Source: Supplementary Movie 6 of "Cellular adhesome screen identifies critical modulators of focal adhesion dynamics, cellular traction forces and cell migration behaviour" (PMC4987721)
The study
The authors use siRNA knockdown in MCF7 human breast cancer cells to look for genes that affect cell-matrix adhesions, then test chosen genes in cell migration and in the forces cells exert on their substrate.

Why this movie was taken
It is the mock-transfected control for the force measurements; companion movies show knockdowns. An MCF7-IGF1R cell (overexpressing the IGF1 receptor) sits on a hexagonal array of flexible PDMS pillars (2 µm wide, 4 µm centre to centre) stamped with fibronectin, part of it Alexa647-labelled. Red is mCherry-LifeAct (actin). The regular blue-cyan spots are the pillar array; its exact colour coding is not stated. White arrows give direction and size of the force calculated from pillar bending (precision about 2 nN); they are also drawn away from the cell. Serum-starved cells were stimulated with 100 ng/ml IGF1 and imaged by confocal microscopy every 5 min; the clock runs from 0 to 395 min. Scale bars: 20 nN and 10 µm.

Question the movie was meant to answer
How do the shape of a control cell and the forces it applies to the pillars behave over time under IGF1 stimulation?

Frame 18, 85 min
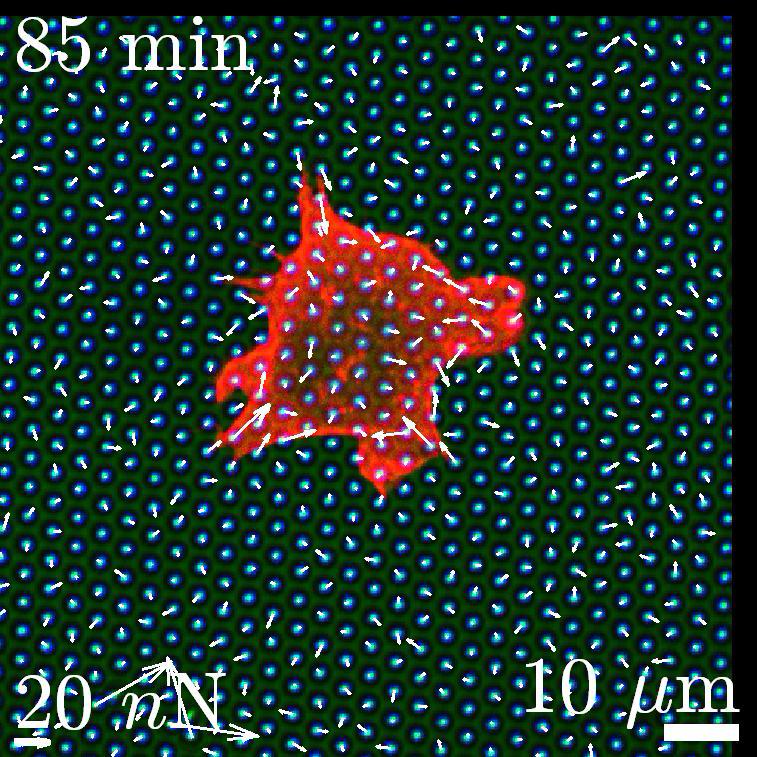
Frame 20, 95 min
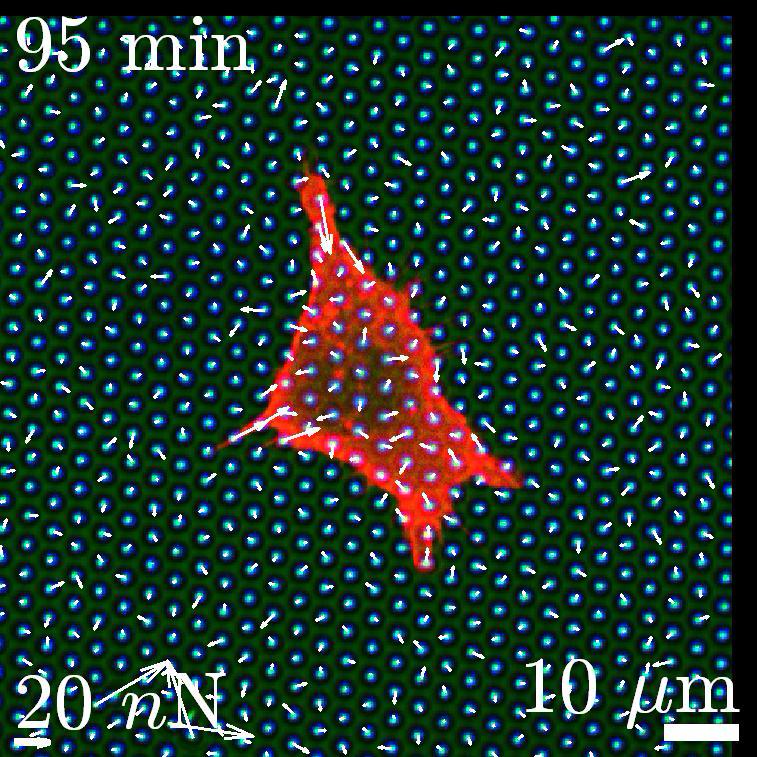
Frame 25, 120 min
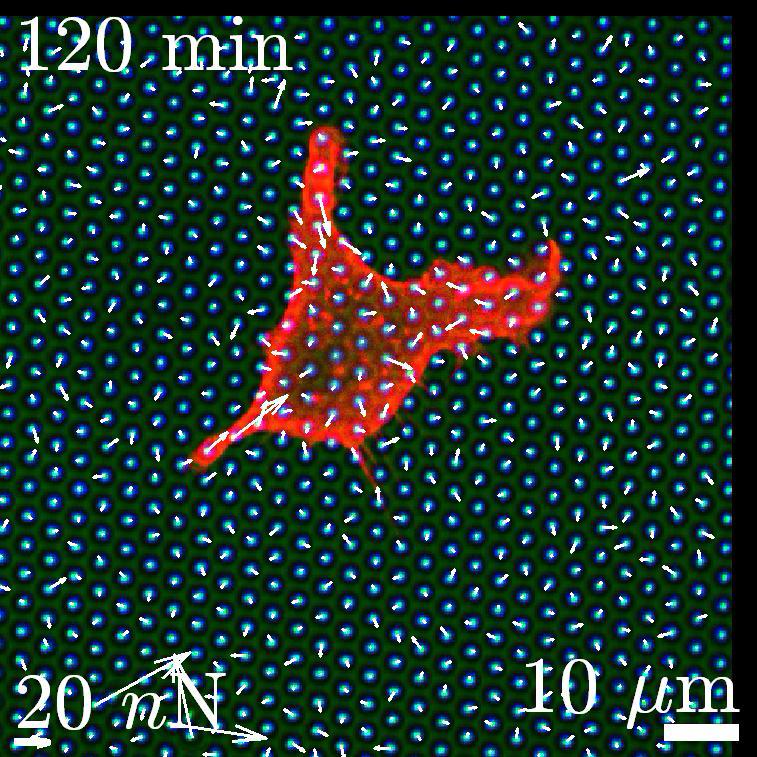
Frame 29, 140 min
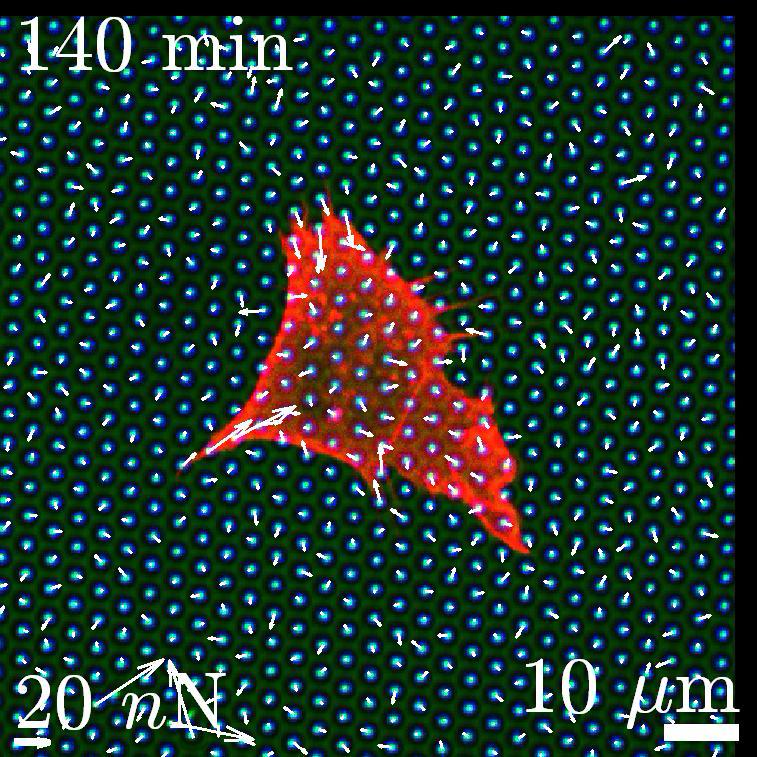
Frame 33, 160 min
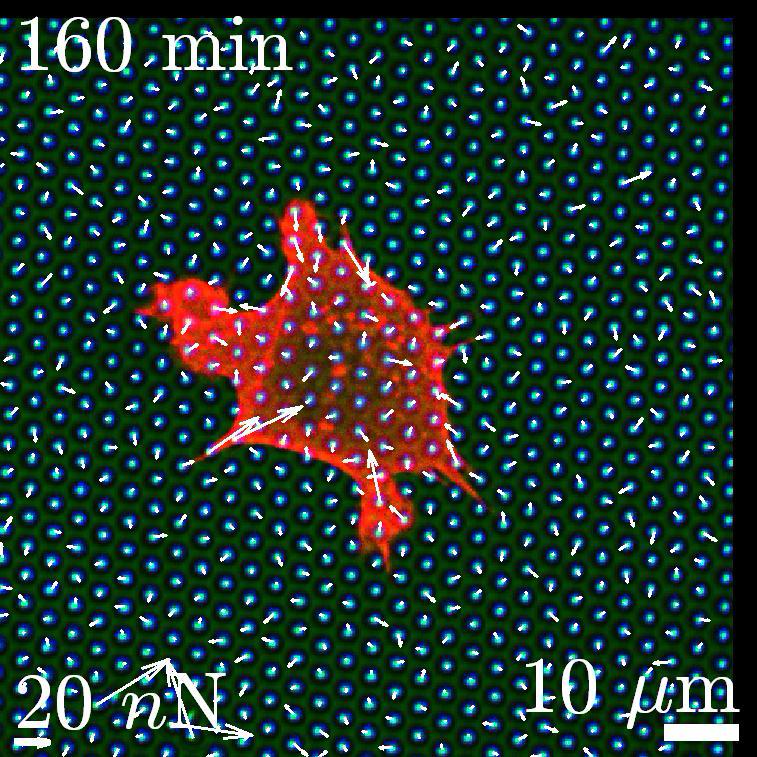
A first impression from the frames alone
Protrusion seems to travel along the cell edge as a sequence of lobes rather than appearing at random sites. Seen: several times a lobe at the upper corner or flank is followed within 5-15 minutes by one further along the same edge. At 85-95 min, protrusion passes from the flank lobe to the neighbouring corner. At 175-190 min, the scalloped flank is followed by an arm at the fibre-bearing corner, then by the necked lower arm. At 250-265 min, the flank lobe turns into a hook running down toward that corner. At 315-345 min, it passes from upper corner to lower flank, fibre-bearing corner and lower foot in turn. At 280-300 min, the opposite flank shows a shorter sequence in the opposite rotational sense, also ending at the lower side. Known: excitable actin and Rac/PI3K activity can travel laterally along cell edges. Inference: a slow, lateral excitable wave may run here from corner to corner, with each corner acting as a relay. The 5 min interval and the choice of episodes could create an apparent order.

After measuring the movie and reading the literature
Some cell bulges creep slowly along the edge
In one control breast cancer cell, once it had spread, new bulges grew mostly at or beside the previous one, and 7 of 13 such series shifted sideways along the edge in one or the other direction, but neither a steady travelling wave nor a handover from corner to corner is shown.

The tests a travelling wave needs come first. A direction kept from step to step is not established: step correlation is 0.02, 0.34 or 0.59 as the lobe cut-off rises from 5 to 10 to 20 um2 (p=0.44, 0.11, 0.04 against a memoryless walk), and sense counts are 13 to 8 or 15 to 20. Long rotation is not above chance. Fast imaging, a signalling reporter and a second mock pillar cell are unavailable.

What is seen is narrower than the first reader's claim. The named episodes exist as short slanted streaks in the angle-time map, in both senses of rotation. Three unusable frames interrupt the series. Order appears in the spread cell, after about 140 min: newly covered area is twice as common as chance within 10 degrees of the previous gain, and 1.2 times at 15-65 degrees. Before that, neither is clear. Late lobes form 13 chains of three or more, against 4 by chance; 7 of 13 shift at least 20 degrees, and overall 6 go clockwise and 7 anticlockwise.

Synthetic data helped to separate explanations. Lobes flickering in place would move back and forth; the late chains spread further with time than that. A creep of 8-12 degrees per frame resembles the data. A dominant wave of 20 degrees per frame does not, because it would put more pairs at 15-40 degrees than at 0-15. A memoryless sideways wander remains possible, as does a geometric bias, since ground already covered cannot be gained twice.

A corner relay is not supported late: pairs 40-90 degrees apart are at or below chance. One result points the other way: the largest lobes over the whole movie show an excess at 65-90 degrees (1.77 times, p=0.001), which the late part does not show.

Single cells in 3 of 4 knockdown movies share weak local clustering; directed creep is established in none. Cause and mechanism, including Rac and PI3K, are untested.

The source paper reports force size and turnover, not edge dynamics; Figs 5, 6 and S5 were viewed, and Fig. 5 shows this cell only to 120 min. Laterally travelling bulges that split and move both ways are long described in many cells, and roving PI3K hot spots on posts are known. What is left is a possible slow example in one cell: a new case of a known kind, of low interest.

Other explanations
1. Directed slow lateral wave, about 8-12 degrees per 5 min (about 25%; roughly 3-4 um per 5 min at a 21 um radius, inference). For: observed pair counts, step correlation and displacement growth resemble this synthetic case; large late lobes p=0.043. Against: not significant at 5 or 10 um2, no net rotation beyond 50 degrees above chance, absent early.
2. Corner-to-corner relay (about 7%). For: jump 57 to 121 degrees at 320-325 min; 65-90 degree excess for the largest lobes over the whole movie (1.77x, p=0.001). Against: late, when corners exist, 40-90 degree pairs are at or below chance.
3. Stationary flickering sites (about 5%). For: strongest excess is within 15 degrees. Against: displacement growth and step correlation, a check.
4. Independent random sites (about 3%). Describes the early part; late clustering p=0.0005-0.001 contradicts it.
5. Selection and 5 min aliasing: simultaneous separate lobes (245, 275, 315 min) let an observer join pairs. Contributes in any case.
6. Swinging of a loosely attached arm (250-265 min hook): not testable here.

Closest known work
Nearest: PMC3914813, passages opened. Reviews and models protrusions travelling along the perimeter, citing lateral waves around spreading cells, 'random bulges splitting and traveling along the leading edge of a lamellipodium laterally in different directions', and a lamellipodium circling a Drosophila cell. Same: protrusions moving sideways in either sense. Differs: other cells and modelling. Left as new: only a possible slow example in one IGF1-stimulated MCF7-IGF1R cell on pillars. The primaries it cites were not opened.
PMC5436877, passages opened: melanoma cells on fibronectin-coated posts with PI3K hot spots around the perimeter, random, oscillatory or persistent. Differs: no lateral wave in the passages read.
PMC7380942, passages opened: Rho/Rac waves front to rear in MDA-MB-231 breast cancer cells, not along the edge.
Abstract only: PMC3305346, Dictyostelium curvature waves, about 35 um/min without surface contact; PMC5902610, growth-factor-induced travelling dorsal ruffles.

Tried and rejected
Edge LifeAct kymograph: no visible bands. My first reading, that lobes merely stay in place with incidental sideways steps, was weakened by the added displacement test: stationary jitter fits poorly. A dominant fast wave (20 degrees per frame) was rejected by pair counts. The early triple excess was not accepted because event tests disagree. Could not be run: fast imaging, a Rac/PI3K reporter, a second mock pillar cell. A model of the already-covered-ground bias was not run.

